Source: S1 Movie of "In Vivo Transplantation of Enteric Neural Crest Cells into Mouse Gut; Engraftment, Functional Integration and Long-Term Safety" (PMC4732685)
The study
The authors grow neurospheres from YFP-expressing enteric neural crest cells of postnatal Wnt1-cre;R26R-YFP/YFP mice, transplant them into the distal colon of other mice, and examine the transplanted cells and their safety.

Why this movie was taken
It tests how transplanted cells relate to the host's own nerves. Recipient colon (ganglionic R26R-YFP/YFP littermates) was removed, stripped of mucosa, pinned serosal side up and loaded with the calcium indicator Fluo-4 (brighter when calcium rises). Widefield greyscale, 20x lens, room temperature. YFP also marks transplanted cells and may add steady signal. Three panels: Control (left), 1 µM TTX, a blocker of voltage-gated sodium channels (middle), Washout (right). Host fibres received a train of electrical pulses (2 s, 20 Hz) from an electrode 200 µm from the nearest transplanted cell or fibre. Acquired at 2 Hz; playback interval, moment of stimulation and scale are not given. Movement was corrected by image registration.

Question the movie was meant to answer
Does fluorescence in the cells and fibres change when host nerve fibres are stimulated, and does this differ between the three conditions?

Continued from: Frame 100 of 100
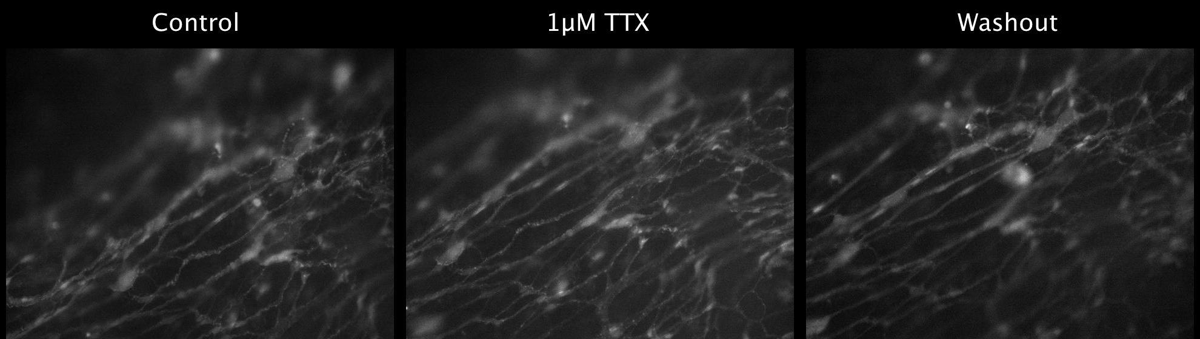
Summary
Transplanted enteric neural crest cells probably form much of this network of cell bodies and varicose processes in the host colon, although Fluo-4 can light host cells too. In electrically stimulated fibres, sodium-channel spikes should open calcium channels, and pumps, exchangers and stores should then remove the calcium. The network is quiet until frame 19. Calcium rises along control and washout fibres together at frame 20, holds near its peak to frame 24, about the length of a 2 s train at 2 Hz, and then falls. A second rise starts in both at frame 60, about 20 s later; there is no third by frame 100. The best-responding fibres gain about 35–50% each time. In TTX only a few thin fibres brighten, by about 6–8%.

The two responses are separate recordings, not a replay: tissue position and focus differ. About 2 s after each response begins, the gut wall contracts in control (to about 4%, then 6% shorter) and less in washout (2%, then 3%), relaxing over many seconds. TTX tissue never contracts.

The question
Yes for fibres. Fluorescence rises in control and washout at frames 20 and 60, and TTX removes most of it, so the response depends largely and reversibly on sodium-channel spikes. The absence of contraction in TTX is an independent sign that nerve output was blocked. For cell bodies the answer is a cautious yes: the plump control and washout cell bodies rise by roughly 10–15%, more than the dark gaps beside them at first, and fall more slowly than neighbouring fibres, whereas the TTX cell body hardly changes. Crossing fibres and out-of-focus light supply part of that signal. Stimulus times are not marked, YFP hides small changes, and host and donor fibres cannot be told apart. TTX also blocks donor spikes, so the movie does not show whether host nerves drive donor cells through synapses or the electrode excites donor fibres directly.

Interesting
1. A few thin fibres still respond in TTX, at both stimuli and without tissue movement. The pulses may depolarise them directly, or they may carry TTX-resistant sodium channels: cultured mouse myenteric neurons keep part of their sodium current in 1 µM TTX (PMC3448635), and Nav1.9, found in enteric sensory neurons, carries such a current (PMC3625748). I am fairly sure of the signal, not its cause. Repeating the train in TTX with cadmium, or in Nav1.9-null hosts, would test this.

2. The cell body's rise is smaller and slower to fall than that of the fibres. Its larger volume may dilute calcium and slow its clearance, spikes may invade it poorly, or it may be a glial cell or immature neuron. I am moderately sure the rise is partly its own. Confocal imaging with a red calcium indicator, then HuC/D and S100 staining, would separate these.

3. Contraction follows the fibres by about 2 s, close to the end of each train, and is larger the second time, before the muscle has relaxed. It could be slow excitation of the muscle, or a rebound after inhibitory nerves stop firing. I am confident of the contraction, not of its type. Atropine, then a nitric oxide synthase blocker, would distinguish them, and nifedipine should abolish the movement while sparing most fibre calcium.

